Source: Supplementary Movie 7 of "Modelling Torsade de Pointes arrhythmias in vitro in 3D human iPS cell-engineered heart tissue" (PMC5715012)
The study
The authors build 3D cardiac tissue sheets, about 5–6 cell layers thick, from human iPS cell-derived cardiomyocytes mixed with mesenchymal cells (non-myocytes). They place the sheets on a multi-electrode array and test how they respond to drugs that block the IKr potassium channel.

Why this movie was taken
It records cell motion and extracellular field potential (EFP) at the same time in a sheet given the IKr blocker E-4031 (2 µM). Top: the same sheet's beating motion (contraction and relaxation), computed by Motion Vector Prediction and colour-mapped by amplitude, with a higher signal threshold on the left and a lower one on the right. No colour key is given; red is presumably more motion and purple little or none. The dot grid is the 8 × 8 electrode array (150 µm spacing). Bottom: scrolling EFP trace (green) with an axis in seconds; the orange arrow at 0 appears to mark the current moment. The curved arrow is an author annotation. No running clock; frame interval not stated. Scale bar 1 mm.

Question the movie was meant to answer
How does contractile motion travel across the drug-treated sheet over time, and how does the simultaneous EFP trace relate to it?

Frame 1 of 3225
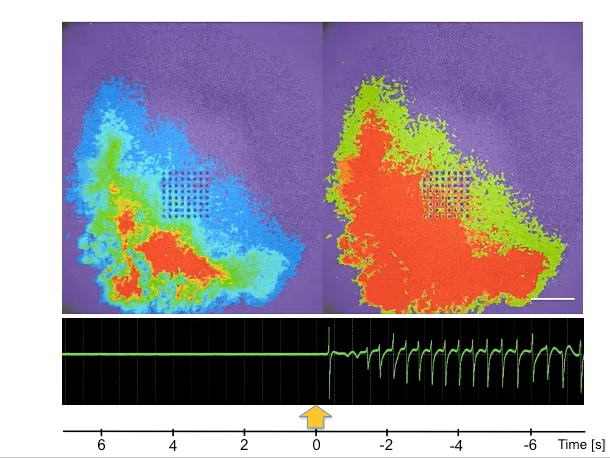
The system is a thin human cardiac sheet in which cardiomyocytes are mixed with mesenchymal cells. In cardiac tissue generally, sodium-driven action potentials pass between myocytes through gap junctions, and calcium entry then triggers sarcomere shortening. Repolarization, helped by IKr (hERG) potassium current, ends each beat and restores excitability. E-4031 blocks IKr, which in other cardiac preparations prolongs action potentials, favours early afterdepolarizations and makes recovery uneven, so waves can block or re-enter. The movie tests whether motion spreads as an orderly front or follows an abnormal path during the electrical activity.

At this moment only part of the sheet is moving. Motion peaks in patches on one side and fades to a ragged border near and beyond the electrodes, while the opposite region is nearly still. This is probably a wave part-way across, but one frame cannot give its direction, or separate contraction from relaxation or non-moving tissue.

The field potential is flat at the time marker. Each sharp deflection recovers toward the side labelled negative, suggesting that side is still to come. If so, a large spike arrives in about 0.4 s, then small irregular waves, then rapid firing roughly every 0.4 s, resembling tachyarrhythmia onset. The flat stretch may be true quiescence or simply precede the recording.

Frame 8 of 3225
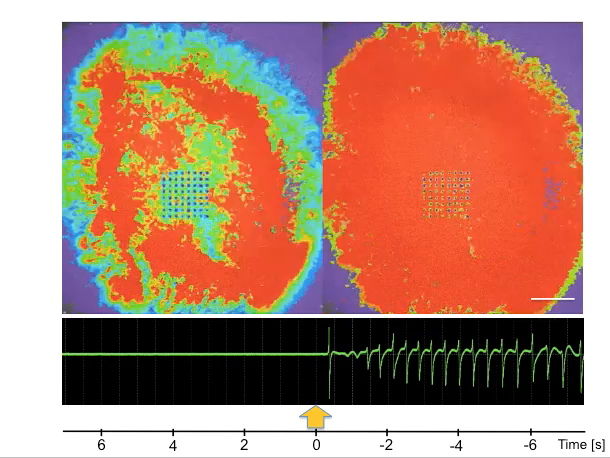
The sheet goes from partial to nearly whole-tissue motion, so the region that looked still in frame 1 is mostly contractile muscle that had not yet joined in, not dead or non-muscle tissue. Motion extends from the originally active flank, past the electrodes, to the opposite margin within a few frames. This fits one excitation wave passing through gap junctions, each myocyte shortening as its calcium rises, although already contracting tissue may also be pulling its neighbours.

At the higher threshold, motion is weaker around the electrodes and at the rim than in a broad ring between. Opposing pulls could partly cancel centrally, while the rim may be thinner or more firmly attached; the central cells could also be slowing.

The field-potential trace has not visibly scrolled. Because excitation must precede contraction, motion before the marked spike suggests the trace and motion displays are not exactly aligned here. Neither re-entry nor a drug-induced conduction defect is evident yet.

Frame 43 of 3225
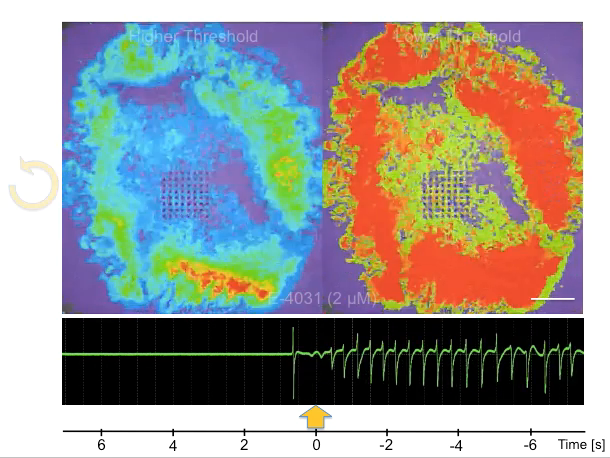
The sheet now loses motion unevenly after one strong movement, a dip at its centre and a second surge of nearly whole-sheet motion. Tissue around the electrodes quiets first and most, while a surrounding band keeps moving, strongest near one margin. Only one large deflection falls in this stretch, so the two surges are most simply the shortening and relaxation of one beat; in the untreated control sheet of this study (Supplementary Movie 3) each spike is likewise followed by two motion sweeps. The recurrence therefore does not count against my earlier single-wave reading. A central area stilling while the periphery moves would suit a wave circling it, but residual tension or passive pulling could do the same. The appearing curved arrow is the authors' interpretation, and I cannot yet trace a continuous rotation.

The large spike has passed the marker, confirming which side of the trace is upcoming. The marker now lies among small, irregular deflections, possibly delayed afterpotentials or weak, fragmented local activation under IKr block. The trace advances in jumps of about 0.5 s, so I cannot pair individual surges with deflections exactly.

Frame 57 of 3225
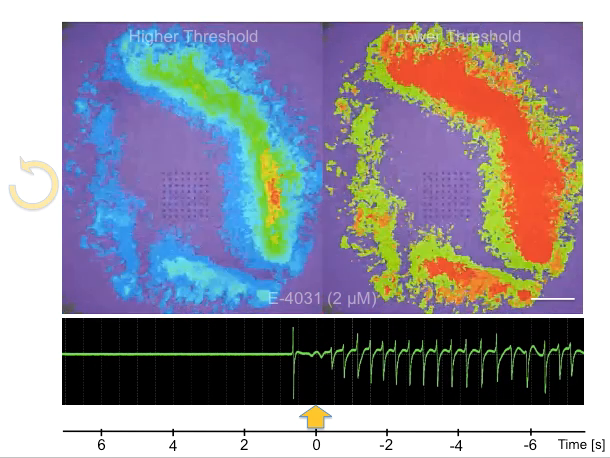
The sheet's activity becomes strongly one-sided. The margin that led at frame 43 weakens, motion peaks briefly at the opposite margin, and muscle there and along one connecting flank then moves together as a long crescent. That flank had nearly quieted before becoming strong again, so its cells passed through two motion phases: shortening then relaxing, or the ends of two closely spaced beats.

The shift of peak motion from one margin to the other fits the circulation suggested by the authors' arrow. However, the crescent's later spread along the flank does not advance in one clear direction, so re-entry remains unproven. The muscle over the electrodes still moved weakly midway and is now still. It may be resting, refractory or held shortened, since lack of motion does not distinguish these. Uneven recovery under IKr block could produce such asymmetry, but so could mechanical pulling.

The field potential did not scroll, so this surge cannot be assigned to a deflection.

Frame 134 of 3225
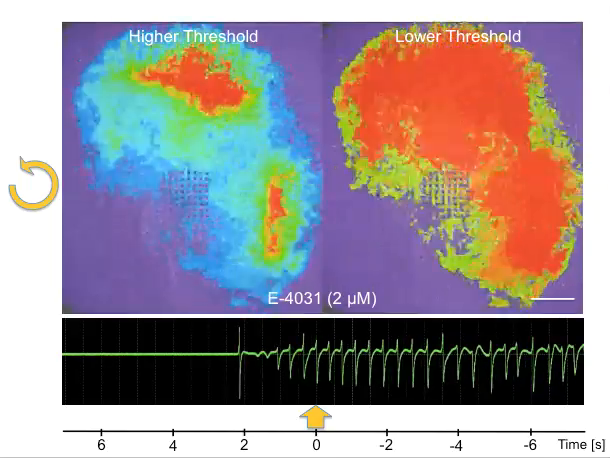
The sheet has passed from irregular, weak activity into sustained rapid firing. About 1.5 s of trace has scrolled past, bringing deflections roughly every 0.4 s to the marker. Motion now waxes and wanes without the whole sheet ever falling still: the crescent strengthens, breaks into separate patches, then rejoins, with peaks at one margin and along the adjoining flank. Some myocytes are therefore probably shortening while others relax. The opposite lower quadrant, which moved in the early beats, stays nearly quiet, perhaps blocked, still contracted or displaced too little to register.

Repeated deflections alongside weak motion over the electrodes make simple rest there less likely than I allowed at frame 57. Fast beating may leave too little time for calcium removal and relaxation, keeping excursions small.

Peak motion shifts from flank toward margin, then reappears on the flank, which fits the authors' rotation, but I cannot follow one front around a full circuit. Repeated triggered beats from afterdepolarizations under IKr block remain possible.

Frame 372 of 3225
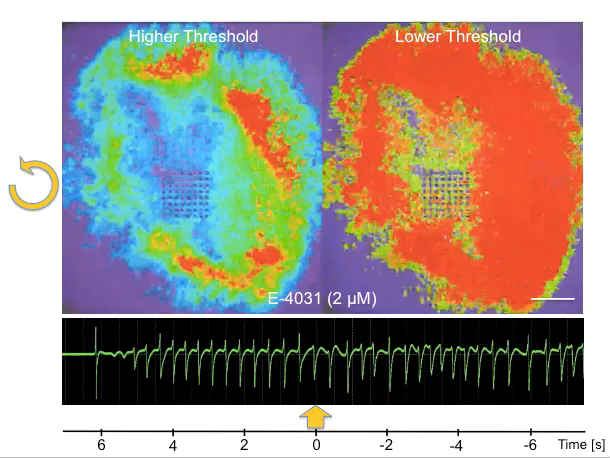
The sheet sustains a fast rhythm, and tissue nearly all the way around the electrodes now takes part. About 4 s of trace passes with sharp deflections roughly every 0.4 s; that regularity suits a wave recirculating on a fairly constant path, or one rapidly firing focus. Motion alternates between a crescent along one margin and flank and a broader, patchy ring around a quieter centre, and some muscle is always moving.

The lower quadrant repeatedly joins in, so its stillness at frame 134 was a passing phase, not lasting block. The ring's strong movement also shows that rapid beating does not limit excursions everywhere. Weak central motion may instead reflect a pivot region or balanced pulls; if the deflections are local, that muscle is still excited.

The patterns I compare are more than one beat apart, so they cannot establish direction of travel. At the marker, deflections begin to space out and vary, perhaps as IKr block makes recovery between beats uneven.

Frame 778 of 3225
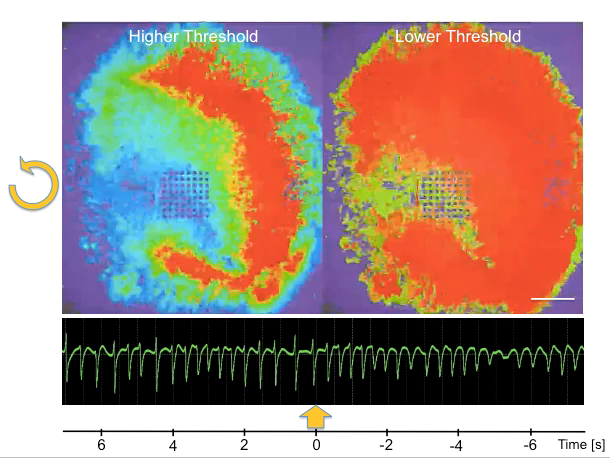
The sheet twice breaks out of its fast rhythm during these roughly 6.5 s. At about 8.2 and 12.1 s the weaker side falls still while the strong flank moves; motion then takes in the upper margin and, within about 0.2 s, nearly the whole sheet, electrode region included, before asymmetric firing returns. Each broad beat follows a second or two in which the quiet zone lay about 1 mm or more off the electrodes toward the weaker flank, so a circuit whose core drifts toward the margin may be lost there and start again. The order, flank then upper margin then weaker side, fits the authors' arrow.

Deflections at the marker vary in height and come about 0.3 to 0.55 s apart, the longest gap falling around the second broad beat, which weakens my frame 372 idea of a constant path. Uneven recovery under IKr block could make a re-entrant wave meander; afterdepolarizations could add extra beats.

Between and after the broad beats, a still band runs through the electrodes and divides two moving territories. It may be where shortening reverses to relaxation; such a phase boundary extending from near the centre would suit rotation, though opposing pulls could also produce it. Now the strong flank moves again as a long crescent, and upcoming deflections shrink and regrow.

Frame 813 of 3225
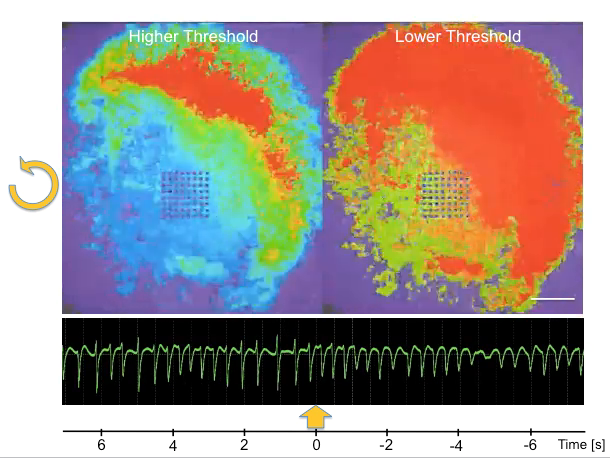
The sheet now shows the clearest sign yet of a wave circling through the muscle. The trace advances only about 0.5 s, so direction can be judged within roughly one beat. Peak motion withdraws from the lower quadrant, climbs the strong flank and reaches the adjoining margin. The flank then surges again and motion shifts toward that margin a second time, both times in the sense of the authors' arrow.

A still zone first lies below the electrodes, then between them and the flank before disappearing, separating the old margin activity from the renewed flank activity. This strengthens my phase-boundary reading: one territory may be finishing its movement as the next begins.

The flank pattern recurs after roughly one deflection interval, which suits successive turns of a re-entrant wave, though shortening and relaxation could still produce paired surges. The side opposite the flank moves only weakly, so the return path is unconfirmed. A repeatedly firing focus near the lower flank remains possible.

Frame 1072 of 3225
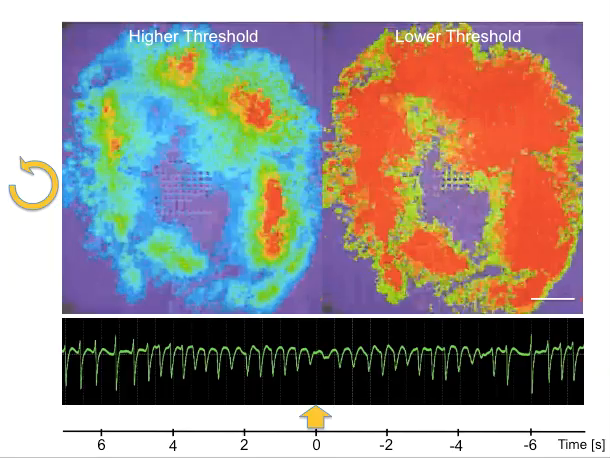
The sheet keeps firing rapidly with motion organised around its centre, while the electrical signal at the marker fades. Over about 4.4 s, deflections keep coming roughly every 0.3 to 0.45 s but shrink almost to nothing, although strong motion continues around the electrodes. The rhythm has therefore not stopped. A re-entrant core drifting close to the recording electrode could produce such fading, as could weaker local excitation or changing wave direction. In other cardiac tissue, waxing and waning amplitude under IKr block resembles torsades-like activity, for which drifting rotors are one proposed source [PMC10948600].

The still band repeatedly returns, running from the electrodes toward the upper flank, and at one point a second still arm extends toward the opposite side. Its repeated meeting near the electrodes favours phase boundaries around a central pivot over random patches. The side opposite the flank, weak at frame 813, now joins a nearly complete ring, so a return path is plausible. The patterns I compare are about two beats apart, however, so they do not show direction, and pulling between neighbours could also shape the still zones.

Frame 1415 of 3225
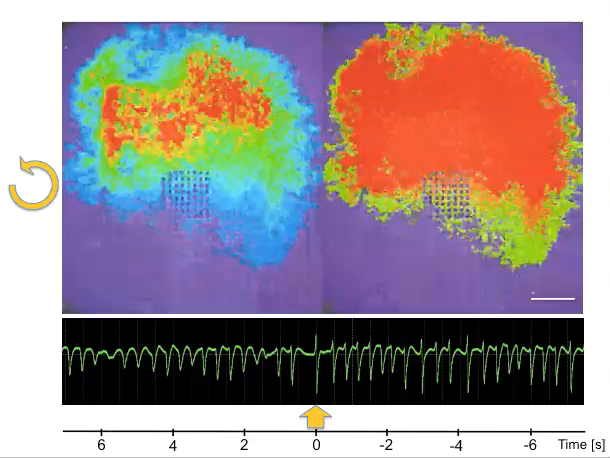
The sheet's rotating pattern gives way to a single broad movement, suggesting the circuit has broken or shifted. For most of these roughly 6 s, motion still circles a quiet centre with still arms, and deflections regrow, then fade a second time. During that fade the still zone is compact and lies over the electrodes, which supports a core near the recording site, although the centre was also quiet when deflections were larger. In the last half second the still zone slides below the electrodes and opens onto the lower margin, as a drifting core reaching the edge would; in models, a spiral that drifts into an inexcitable boundary is extinguished [PMC7840178].

The deflections then return larger, and the last gap lengthens to about 0.7 s before a tall, sharp spike reaches the marker. Muscle from the upper margin to the electrodes, including tissue that had been weak, now moves together while the lower quadrant is still. This is partial activation like frame 1, but of the opposite half. The longer gap probably let myocytes recover excitability and calcium stores, so that one coherent wave could cross them.

Whether this beat came from a new focus or a displaced circuit is unclear, and rapid deflections are still to come, so the arrhythmia has not ended.

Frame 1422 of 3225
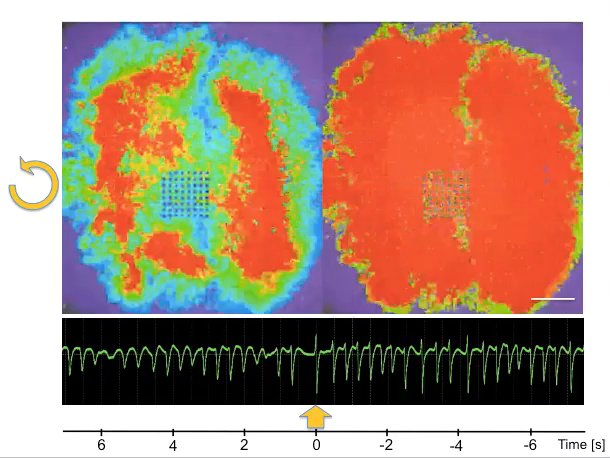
The sheet completes the broad beat that began at frame 1415. In roughly a tenth of a second, motion spreads from the upper territory past the electrodes to the lower margin, recruiting the quadrant that was still. As in frames 1 to 8, partial motion becomes whole-sheet motion within a few frames, but the direction is reversed: the first beat began on the lower side and reached the upper margin last. The spread fits one wave crossing recovered, excitable muscle through gap junctions instead of circling, and the changed direction means such waves need not share one starting site. The tall spike still at the marker suits such synchronous local activation, though the trace has not scrolled.

Motion now forms two strong flanks separated by a weak seam running from the upper margin, along the electrodes, toward the lower margin. With nearly all the muscle active, the flanks are probably pulling toward each other, leaving little net displacement between them. The seam crosses the sheet instead of ending at a pivot, so I should soften my frame 813 reading: a still band alone does not show a rotating phase boundary. Whether re-entry resumes depends on the next rapid deflections.

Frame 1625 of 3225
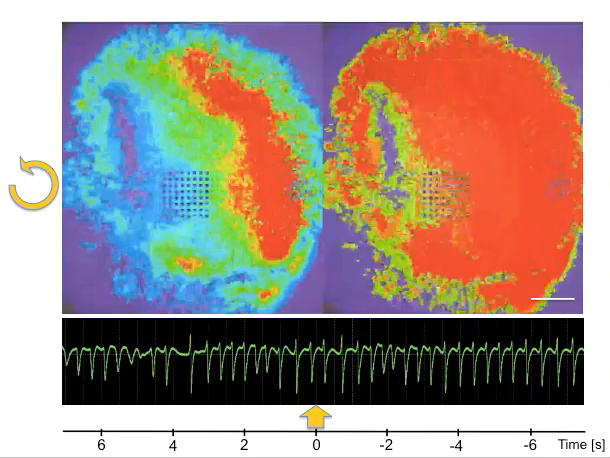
The sheet falls back into rapid, asymmetric activity, so the broad beat at frame 1422 reset the rhythm only briefly. About 3.5 s of trace passes, and after a gap of roughly 0.5 s the deflections return every 0.3 to 0.45 s. Motion again occupies a crescent along the strong flank, at times joined by the lower or upper margin, while the opposite flank weakens. The recovered muscle probably met uneven refractoriness under IKr block, letting a wave block on one side and re-enter, although a fast focus remains possible.

Midway, the still zone sits over the electrodes and sends arms toward the upper margin and strong flank, ending centrally unlike the frame 1422 seam. Deflections shrink around then, and regrow as the still zone moves off the electrodes toward the weaker flank. That pairing supports a drifting core, though central stillness has accompanied large deflections before. The motion patterns I compare are over one beat apart, so direction remains unresolved. Upcoming deflections look taller and steadier, suggesting the circuit may be settling.

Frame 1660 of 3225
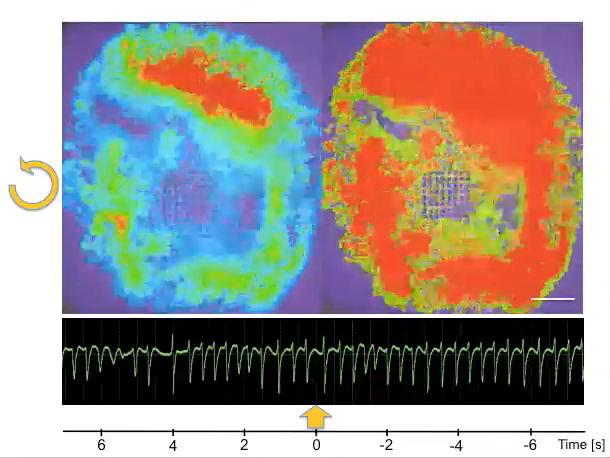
The sheet's strongest movement passes from the strong flank to the upper margin, in the direction of the authors' arrow. The trace advances only about 0.5 s, roughly one beat. The flank weakens around a still centre, surges again within about 0.2 s, then hands its peak to the upper margin while muscle along the previously weak opposite flank moves too. This makes a return path around the electrodes more plausible, though activity there is too patchy to follow one front through it.

The two flank surges are closer together than the neighbouring deflections, about 0.35 to 0.5 s apart, so they are probably shortening and relaxation within one cycle. That weakens my frame 813 reading of repeated flank surges as successive turns of a wave.

Between surges the still zone covers the electrodes and extends arms outward, then shrinks back toward one side. Changing balance between pulls could shape it, as could a re-entrant core. A rapid focus near the flank is still possible.

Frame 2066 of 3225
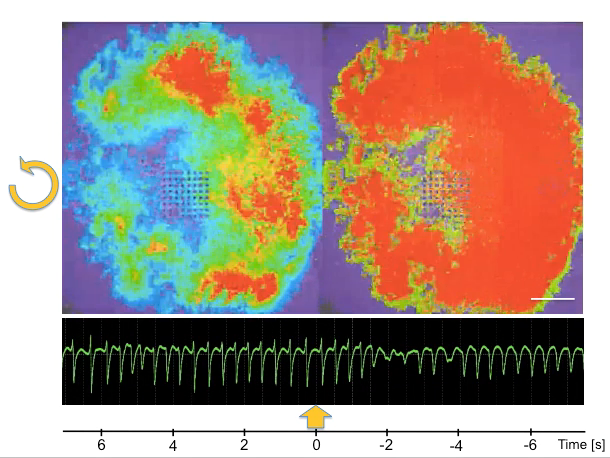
The sheet first breaks into another broad beat, then settles into a steadier fast rhythm. At about 28.2 s the weaker side falls still while the strong flank and adjoining margins move, and within about 0.1 s nearly the whole sheet is moving; a taller deflection after a gap of about 0.5 s lies close in time. The quiet zone had just opened onto the weaker flank's margin, so a core drifting to the edge and being lost there is a likely reading. Asymmetric firing is back within half a second. Over the rest of these 6.5 s or so, deflections briefly shrink and then come tall and regular every 0.35 to 0.45 s, which suits a circuit on a more stable path or a focus firing steadily.

The still zone shifts along with that change. It lies over the electrodes as the deflections shrink, moves just below them, then becomes an island about 1 mm toward the weaker flank while deflections are tall. This is the same pairing as at frame 1625, so a core drifting off the recording site gains support, although balanced pulls could also leave that muscle still.

Now most of the muscle moves and only a small still patch remains beside and partly over the electrodes. The trace ahead fades again within about 2 s; a drifting core predicts that the still zone will then return to the electrodes.

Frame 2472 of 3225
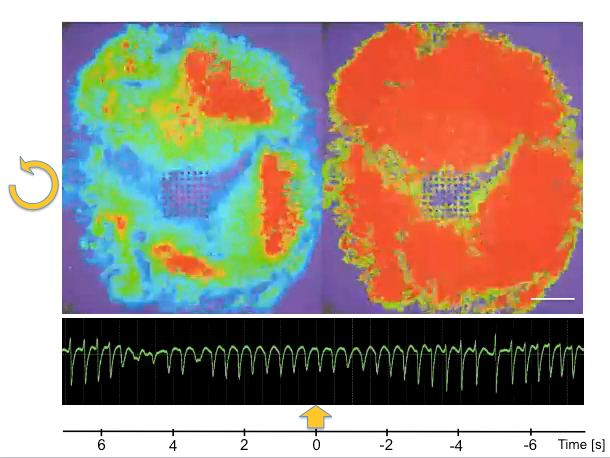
The sheet's still centre returns to the electrodes as the deflections fade, as I predicted at frame 2066, so a core drifting over the recording site gains support. Over about 7 s the deflections shrink to small, irregular waves, then come back regular, roughly every 0.4 s. They are now smoother and smaller than the tall ones before the fade, while strong motion continues around the centre.

The still zone does not leave once the rhythm regularises, so deflection size does not simply track its position. The core may linger nearby and weaken the local signal, or opposing pulls may hold that muscle still.

Still arms leave the electrodes at changing angles: first toward the weaker flank, later as a seam crossing the sheet, then as a hook curving under the upper margin, and now toward both flanks. The hook would suit a spiral phase boundary, but these patterns are about three beats apart and cannot show direction. Deflections grow again within about 3 s, so a drifting core should then move off the electrodes.

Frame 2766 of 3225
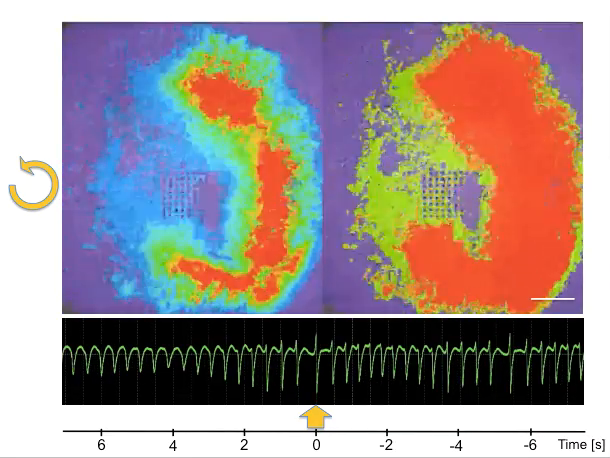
The sheet's circuit appears to shift away from the recording site, and its rhythm slows. Over about 5 s, small smooth deflections become tall and sharp, and their spacing lengthens from roughly 0.35 to 0.5 s before the tallest spike reaches the marker. Those late deflections gain a brief upward peak before the deep downstroke, which in extracellular recordings generally marks a front approaching and then passing the electrode.

The still zone first stays over the electrodes with arms extending outward, even as deflections grow. About 1 s before the spike, it lies as an elongated island between the electrodes and the weaker flank, and the electrode region moves. This partly supports my frame 2472 prediction, but the shift lags the electrical change.

Now a crescent of muscle spans the upper margin, strong flank and lower margin, while the weaker flank and electrode region nearly still. Longer recovery probably strengthens local excitation, but this spike does not yet accompany whole-sheet motion. The compared patterns are about two beats apart, so direction remains unresolved.

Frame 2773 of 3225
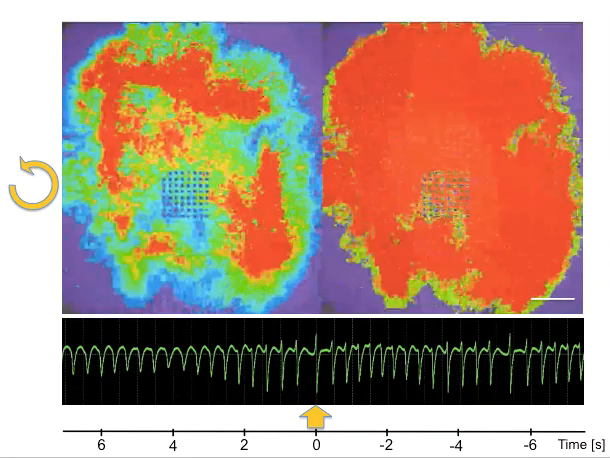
The sheet recruits its weaker flank and becomes almost wholly active, so my frame 2766 remark that this spike lacked whole-sheet motion now looks premature. In roughly a tenth of a second, judging from earlier scrolling, peak motion extends from the upper margin into the weaker flank while the lower margin declines. That is the sense of the authors' arrow and supplies part of the return path I could not confirm, though recruitment is so broad and quick that a single wave sweeping across recovered muscle, as at frame 1422, fits equally well. The longer interval before the spike probably let more myocytes regain excitability and calcium stores.

The still island beside the electrodes has nearly gone, so that muscle can move. Weak motion remains over and just below the electrodes, and a small weak notch now separates the upper margin from the strong flank, perhaps where shortening and relaxing territories meet or pull oppositely. The trace has not scrolled, and rapid deflections follow, so the arrhythmia has not ended.

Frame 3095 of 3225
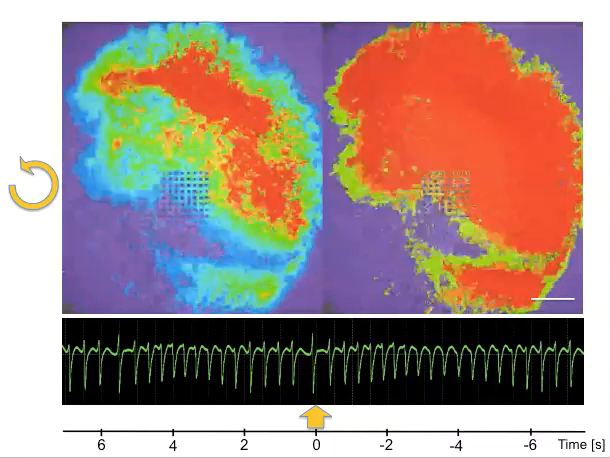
The sheet goes through another bout of rapid firing, then pauses and makes a broad beat. Over about 5.5 s, deflections come every 0.3 to 0.45 s, shrink partly and regrow; a gap of roughly 0.55 s then precedes a tall spike with a brief upward peak. Muscle from the upper margin through the strong flank now moves together while the lower quadrant beside the weaker flank is still, closely matching frame 1415. A longer gap, tall spike and broad motion thus recur, probably because recovered excitability lets more myocytes join one front. The circuit may periodically break or shift, or a focus may pause and restart.

During rapid firing, still arms keep meeting at or beside the electrodes, once curving as a hook. The still zone lies over the electrodes while deflections are small; once they are tall it alternates within each beat between covering them and lying beside them, and over whole beats its centre sits about 0.4 to 0.7 mm toward the weaker flank. In the last quarter second it opens onto that flank's margin, then shifts to the lower quadrant as the upper margin joins. This supports a core drifting off the recording site to the edge, though the link to deflection size is loose. The last shift, from weaker flank to lower quadrant, follows the authors' arrow. Rapid deflections follow.

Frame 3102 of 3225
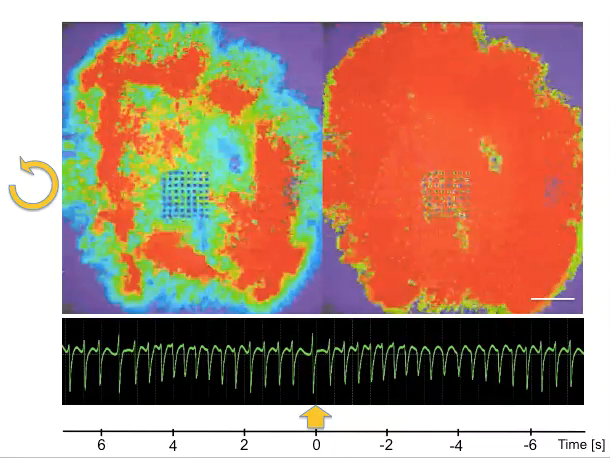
The sheet completes this broad beat by recruiting its last still muscle. In roughly a tenth of a second, the quiet lower quadrant and weaker flank join in, leaving almost no still tissue. Frames 1415 to 1422 showed the same sequence, so late activation of this quadrant is a recurring route once the arrhythmia is under way, with a wave crossing recovered muscle through gap junctions after a longer gap. It is not a fixed property of that muscle, because in the opening beat the lower side moved first. Passive pulling by neighbours may add to the spread.

Peak motion now forms a broken ring around weaker central muscle. The upper strong flank, which led, has lost motion beside the electrodes, perhaps as shortening there slows or opposing pulls balance. Two small weak patches on either side of the electrodes are more like the frame 1422 seam than a single pivot.

The quadrant was already bordered by moving muscle on two sides, so its recruitment alone does not establish rotation. The trace has not scrolled, and rapid deflections follow.

